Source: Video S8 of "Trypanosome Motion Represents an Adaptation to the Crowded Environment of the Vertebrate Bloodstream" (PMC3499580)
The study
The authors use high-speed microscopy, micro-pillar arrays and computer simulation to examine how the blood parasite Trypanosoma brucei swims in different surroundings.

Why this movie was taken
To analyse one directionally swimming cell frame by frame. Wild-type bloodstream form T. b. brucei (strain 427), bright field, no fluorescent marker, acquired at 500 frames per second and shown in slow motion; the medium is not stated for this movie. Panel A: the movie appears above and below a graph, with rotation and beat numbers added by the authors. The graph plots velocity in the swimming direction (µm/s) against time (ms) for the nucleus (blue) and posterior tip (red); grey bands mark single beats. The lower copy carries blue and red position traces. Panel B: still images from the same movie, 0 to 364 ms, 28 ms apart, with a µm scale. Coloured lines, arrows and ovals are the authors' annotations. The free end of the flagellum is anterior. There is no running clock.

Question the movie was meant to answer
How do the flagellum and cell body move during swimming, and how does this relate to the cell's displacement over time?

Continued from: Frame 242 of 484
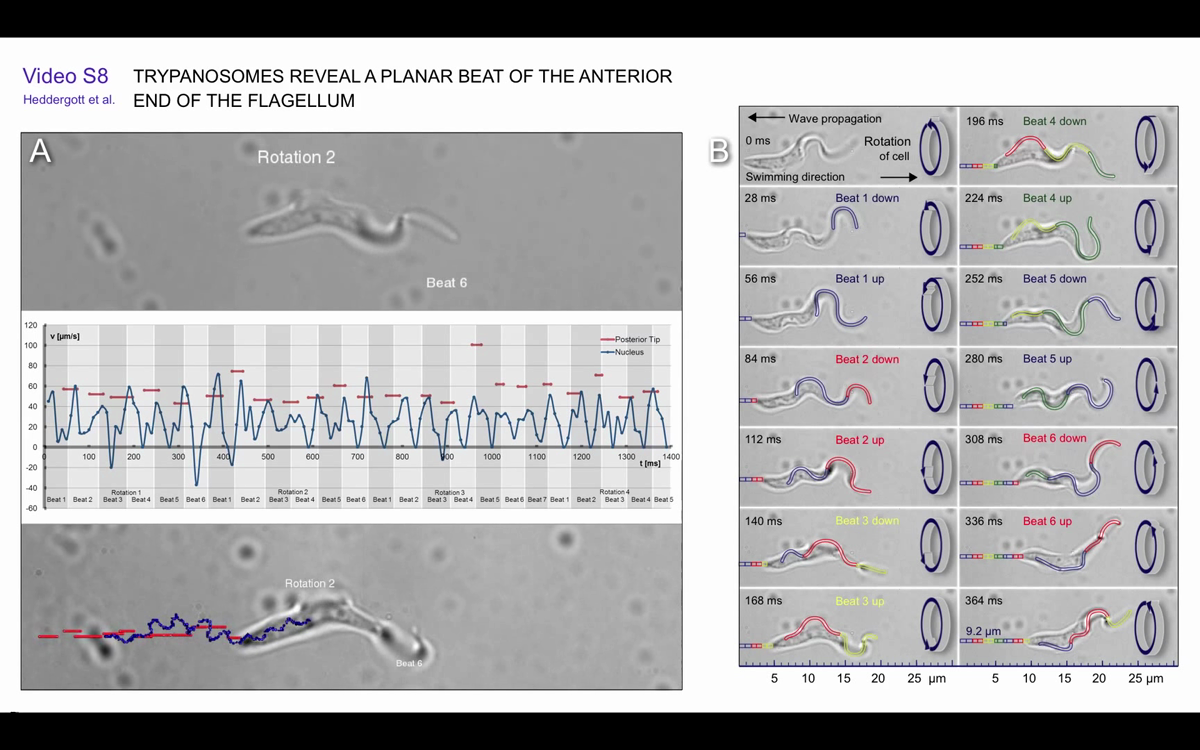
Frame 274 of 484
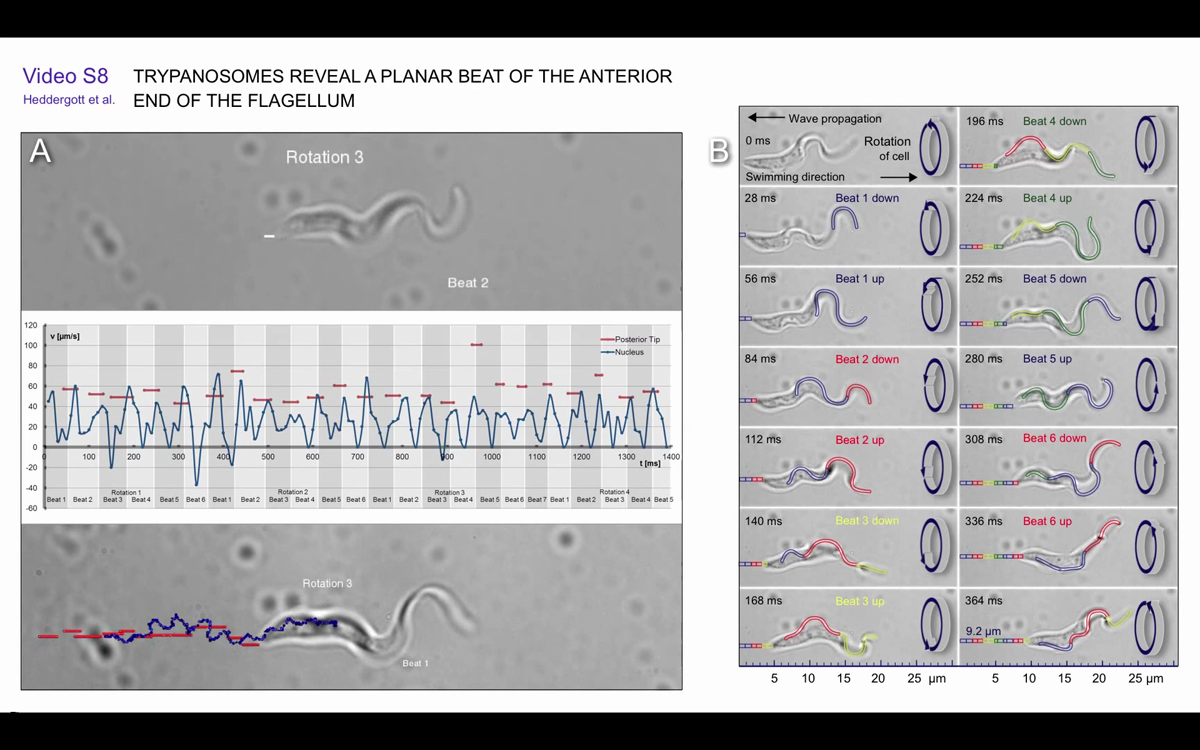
The trypanosome carries its beat 6 bend into the body and begins a third rotation with a wave again broadly in the image plane. The dense bend ahead of the body becomes a clear U at the anterior body, confirming that the wave kept travelling through the straight view. Its dark flank then slides back along the body and fades, probably where the attached flagellum crosses the body and changes depth.

Meanwhile the free flagellum curls into a new U, its tip swings across, and an opposite bend forms, leaving a broad S as the U reaches the front of the body. Beat 1 looked similar in the previous two rotations, supporting a repeating orientation about every six beats. The authors assigned the turn labels, so the recurring shapes are the better evidence.

The nucleus advances with little sideways motion; its plotted velocity peaks near 70 µm/s around the start of rotation 3, then drops sharply, so thrust remains pulsed.

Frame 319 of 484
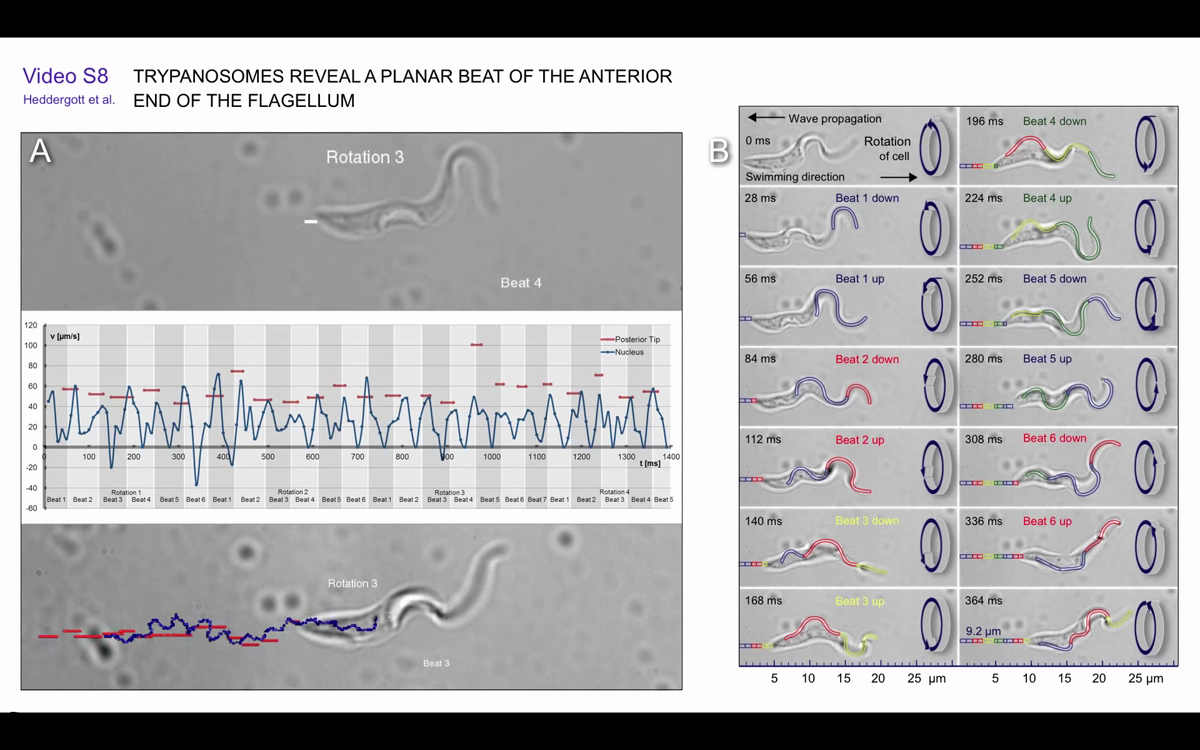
The trypanosome carries its second-beat wave into the body and launches beat 3, and the straight view returns between these beats for a third turn. The tip first curls into a U and swings across. As that U slides back and bows the anterior body, the free flagellum is left nearly straight, pointing off the body axis, with sharp changes in contrast at its base and tip. A hook at the tip then becomes a U at the front of the body with an opposite bend ahead, so the wave again passes through the straight view without stopping. Recurrence at the same phase of each turn favours a rotating, roughly planar beat, with straight stretches between bends contributing.

As the new U reaches the body, the nucleus stalls and shifts sideways, matching the plotted dip below zero in beat 3. The bend is probably briefly deforming the body more than carrying it forward. The authors count seven beats in this rotation, so my six-beat period is only approximate.

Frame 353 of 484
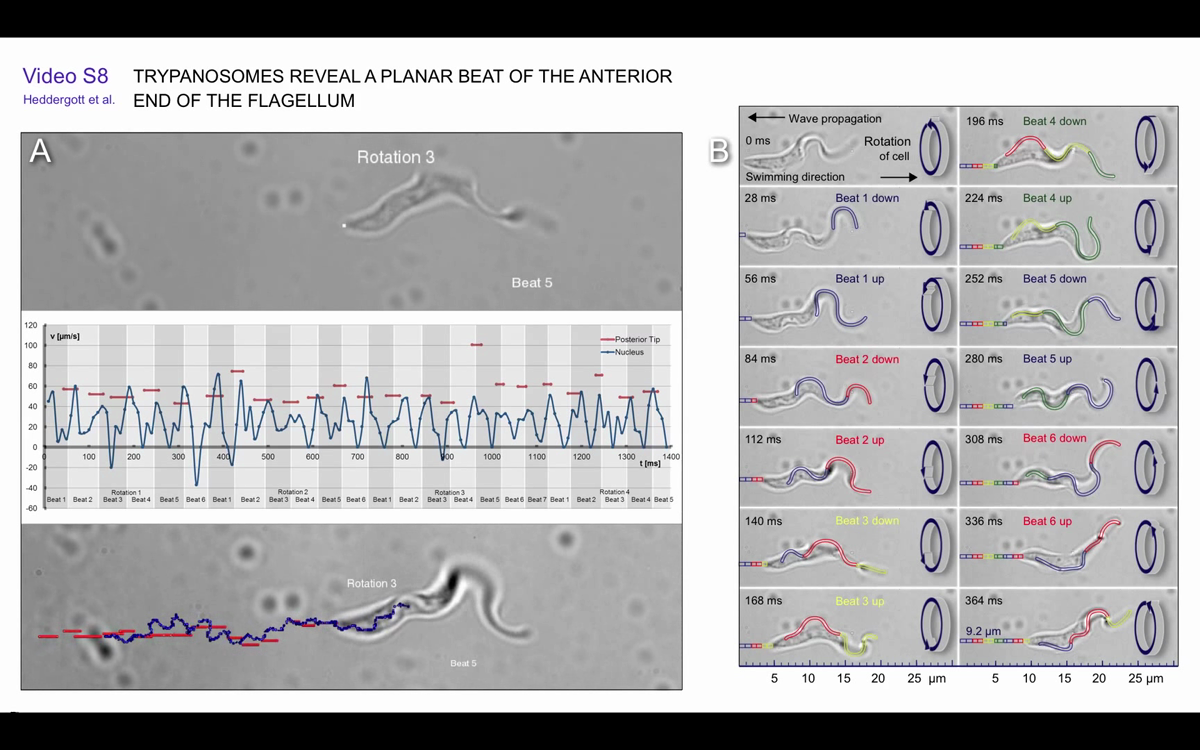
The trypanosome carries beat 4 through a full cycle and starts beat 5, with each bend again forming at the free tip and running back into the body. The tip folds into a U broadly in the image plane, and an opposite bend opens ahead of it. The U then reaches the anterior body and bows it while the next tip hook forms. That new U arrives with a dense rear flank near the body, as it did in rotation 2.

The nucleus advances in steps, with sideways lifts as bends pass, and stays clear of the backsliding of beat 3. The leading upper copy, already in beat 5, shows a long posterior-tip step, matching the plotted 100 µm/s, about twice the nuclear peak. The arching body probably shortens along the swimming axis, drawing its rear forward, so tip speed alone overstates the cell's progress.

That copy then shows a nearly straight free flagellum with a dense spot, about three beats after the last straight view. This again supports two edge-on views per turn, with a straight stretch between bends still possible.

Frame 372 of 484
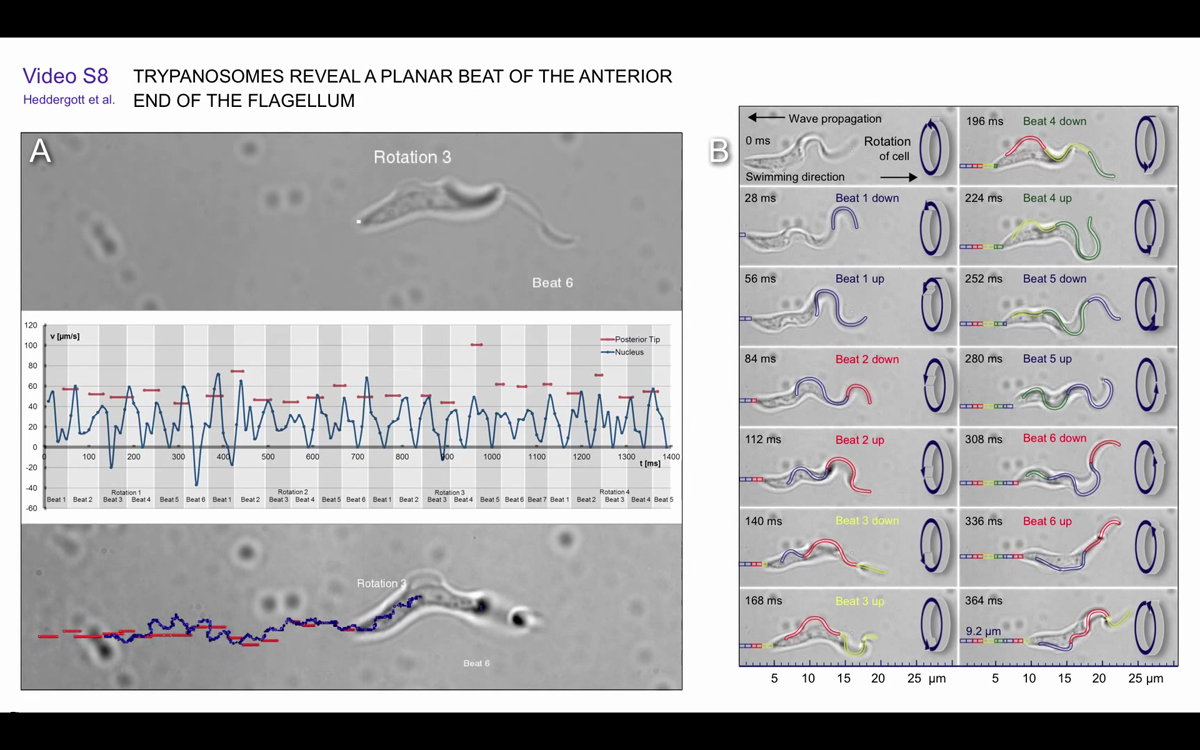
The trypanosome appears to turn its beat plane nearly edge-on while the beat 5 wave keeps running toward the body. The U ahead of the body slides back and flattens into a broad anterior arch, leaving a short, almost straight free flagellum with one dense spot. A second spot then appears nearer the tip, and both move rearward together, keeping about 3 µm apart. They are probably successive parts of one planar wave that run along the line of sight, which also explains why the flagellum looks short. Two travelling spots fit this better here than a straight stretch between bends alone; a separate out-of-plane bend remains possible.

Beside the flattening body, a thin arc stands out in profile, probably the attached flagellum lifting a fold of the cell surface as the old bend passes. It lies on the flank opposite to the scalloped edge seen in beats 2 and 3, as expected after half a turn. The nucleus advances in small steps with a sideways climb, while the posterior end also moves forward, so the wave still gives thrust in this orientation.

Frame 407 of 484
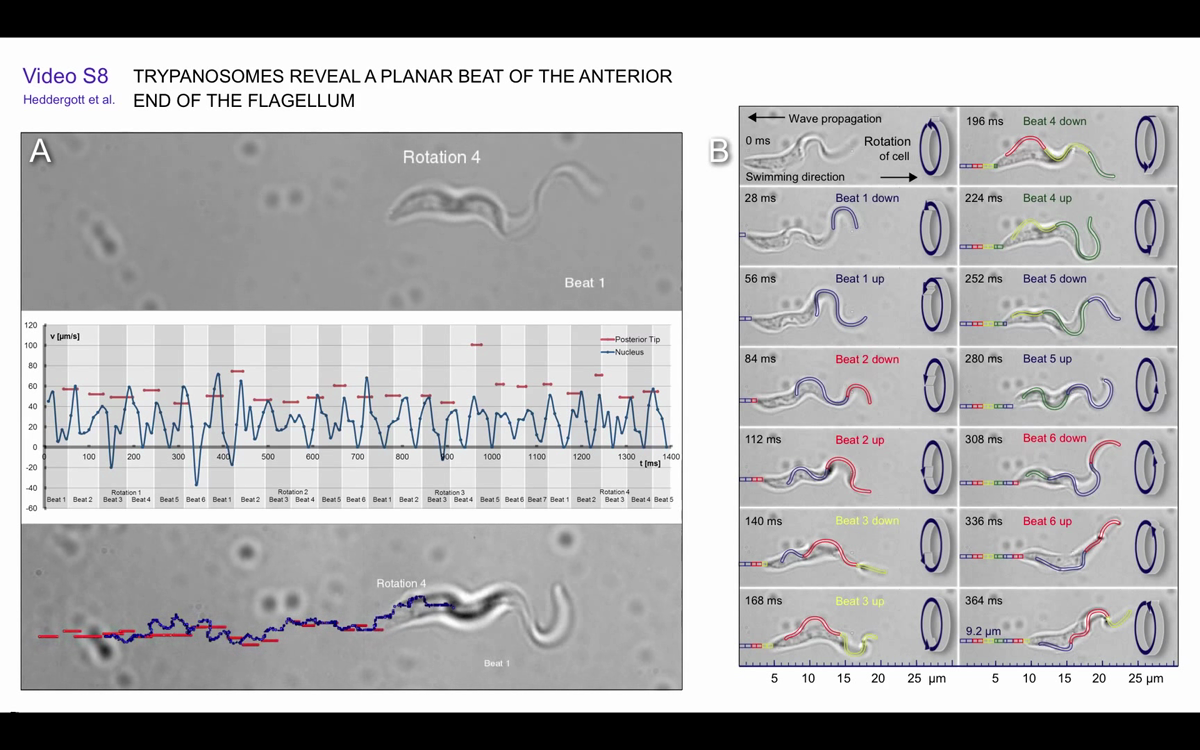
The trypanosome brings its beat back into the image plane as it completes beat 7 and begins its fourth rotation. The two dense spots run into the front of the body and join as a dark crescent along it, as expected if bends lying partly along the line of sight continue down the attached flagellum. The free flagellum left ahead is long, thin and nearly straight before its tip folds into a hook. It is not foreshortened, so a straight stretch between bends and the turning beat plane probably both contribute to this view.

The hook opens into a deep U, slides back to the body and leaves an S as an opposite bend forms ahead, and the next U follows at once. Beat 1 has looked like this in every turn, so the cycle of views repeats even after a seven-beat rotation.

The nucleus stops its sideways climb, dips slightly and then advances almost straight, while the posterior end follows, so these in-plane waves give mainly forward movement.

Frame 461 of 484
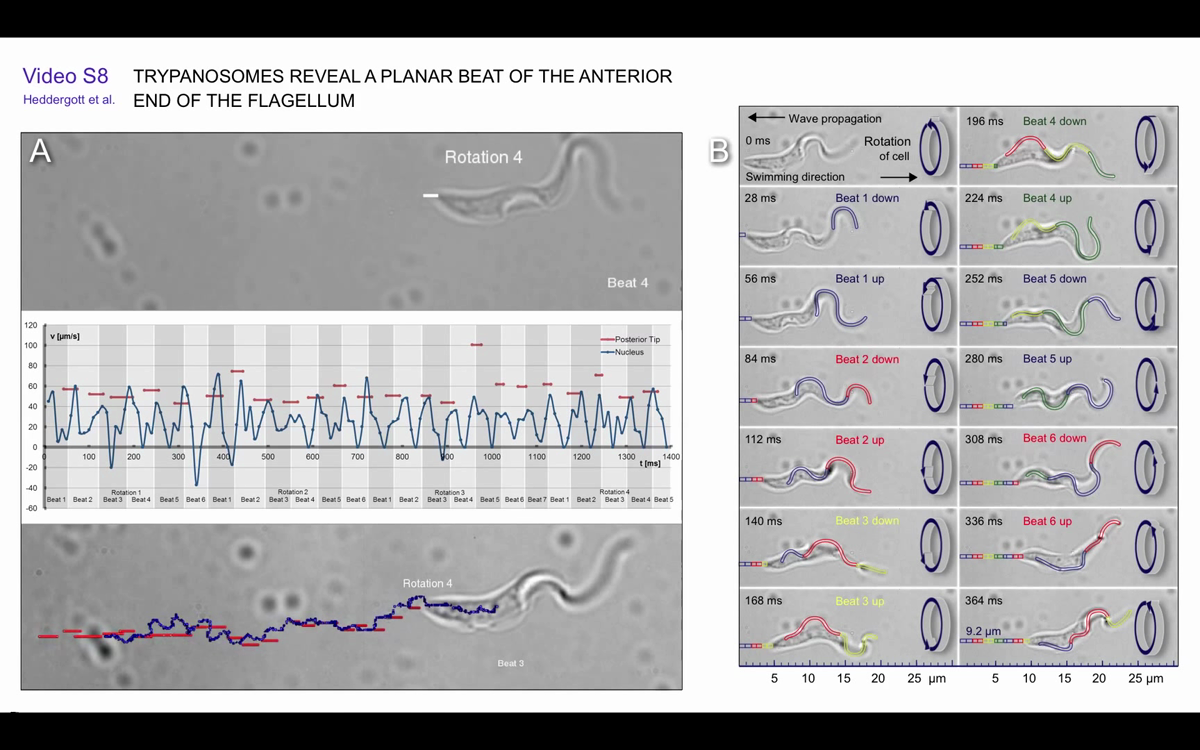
The trypanosome turns its beat plane edge-on again in its fourth rotation, while waves keep running from the free tip into the body. The U of beat 1 slides into the anterior body, then the next tip bend tightens into a kink with a dense spot. That spot appears to move back to the flagellum's base as a second appears near the tip, with a nearly straight stretch between them, as expected of a planar wave seen partly along its own plane. The tip then hooks, opens into an in-plane U, and by beat 3 leaves a broad S, so the wave does not stop.

This view is nearly the same as in beat 2 of the three earlier turns, with the flagellum angled toward the same flank and the same thin scalloped edge along the body, probably the attached flagellum in profile. The four views come about 390, 375 and 405 ms apart, close to six and a half beats each time. A fairly steady turn that is not a whole number of beats would by itself make the labels alternate between six and seven, so the seven-beat turn is no sign that beating and rotation have come apart.

The nucleus advances with a slight sideways drift, and its plotted velocity falls to about zero between thrusts without clear backsliding.

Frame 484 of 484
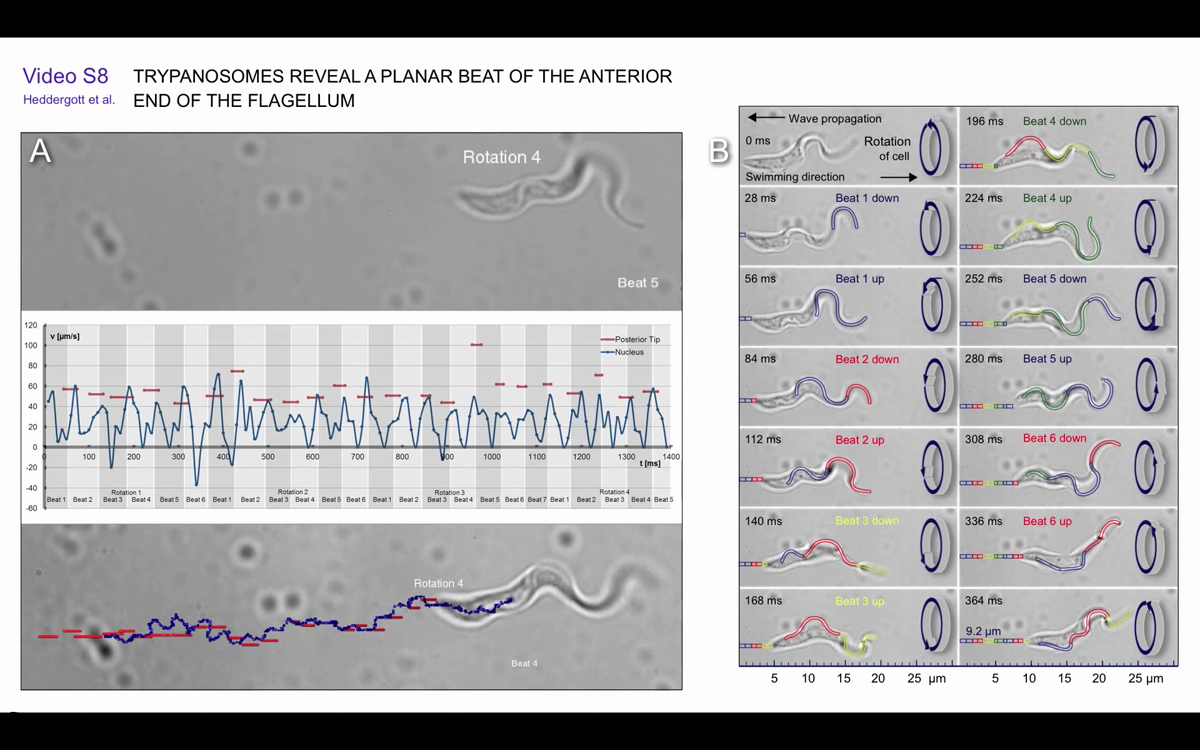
The trypanosome ends the movie still running in-plane waves from the free tip into its body, now through beat 4 of the fourth rotation. The tip swings over into a deep U, which slides to the anterior body and bows it while the opposite bend opens ahead, leaving an S. The nucleus creeps forward and is lifted sideways as the bow reaches it, consistent with part of each wave deforming the body.

The leading copy shows another broad in-plane U in beat 5; the movie stops before this turn's second edge-on view would be due.

Overall, by the authors' counts the cell makes about 17 beats and between two and three turns per second. Its nucleus gains about 31 µm in 1.3 s, near 23 µm/s and similar in each turn, well below its velocity peaks. Smoothed over single beats, the track also swings from side to side about once per turn, as a helical path would. Continuous tip-to-base waves thus give pulsed but persistent progress. A roughly planar anterior beat, slowly turned by the rotating cell, best explains the recurring, mirror-imaged views; the attached flagellum's winding course probably causes that rotation, though this movie cannot test it.

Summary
The trypanosome swims flagellum-first. Bends form at the free anterior tip, run toward the body and continue down the attached flagellum, bowing the flexible body. From other work, axonemal dynein drives the bending; in this viscous world the cell cannot coast, so thrust is pulsed. By the authors' graph, the movie covers about 1400 ms and 24 beats of roughly 60 ms. The first turn ends near 370 ms (six beats), the second near 725 ms (six) and the third near 1130 ms (seven), with a fourth unfinished. The nucleus gains about 31 µm in 1.3 s, near 23 µm/s or 1.4 µm per beat, although its velocity peaks near 70 µm/s and goes briefly negative near 150, 340, 420 and 890 ms. The authors' 9.2 µm in 364 ms comes from the still series, which runs from the middle of the second turn into the third. Broad in-plane U and S shapes alternate with straight or foreshortened views every 185–205 ms, about three beats. Successive straight views are near mirror images, and every second one is nearly the same. A roughly planar anterior beat carried around by a rotating cell best explains this.

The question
Mostly answered. The movie clearly shows tip-to-base waves bending the flagellum, then the body (frames 123 and 353), and persistent but pulsed advance with sideways nuclear movement (traces in frames 242 and 484). Stalls often coincide with a bend deforming the anterior body, so nuclear velocity mixes body bending with true progress. Other work warns that rotation and a helical path alone make such single-point speeds fluctuate (PMC4752354).

Rotation is well supported. The straight view of frames 35, 171, 302 and 444 shows the flagellum angled to one flank and a thin body edge on the other; in frames 103, 238 and 368 both have switched sides. The nuclear track also swings sideways about once per turn. Planarity is supported but not proven: one focal plane cannot measure depth, and straight stretches between bends contribute. Three-dimensional imaging of forward swimmers elsewhere also found a tip-to-base beat with rotation about the long axis (PMC6737910). Handedness and the cause of rotation remain untested; turn and beat counts are the authors'.

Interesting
1. One turn takes about 375–405 ms, between six and seven beats, so the same cell orientation meets a different beat phase each time. This alone can give the authors' counts of six, six and seven. Whether rotation is geared to the beat by cell shape is open; confidence is moderate, with three complete turns. A recent study measured 2.7 turns and 20.5 beats per second (PMC12136433), a ratio of seven to eight, so the ratio may vary. Three-dimensional tracking of many cells at different viscosities would test it.

2. The posterior tip moves in about one short step per beat, at about 40–100 µm/s, and can stand nearly still between steps, while the nucleus fluctuates and sometimes slips back without a visible wave reversal. The body may shorten and extend like a soft spring. Confidence is moderate, since the step traces are the authors'. Tracking tip, nucleus and whole-body centroid together would separate deformation from slip.

3. Bends repeatedly develop a dense rear flank where they enter the body, and a thin edge lifts along one flank, then the other. The winding attachment may turn planar bending into twist, driving rotation. In procyclic forms, a helical cell shape rather than the beat itself was proposed to cause rotation (PMC5308837). Confidence is low because focus alters contrast. Fast volumetric imaging of a labelled flagellum, and mutants with altered attachment, would test it.

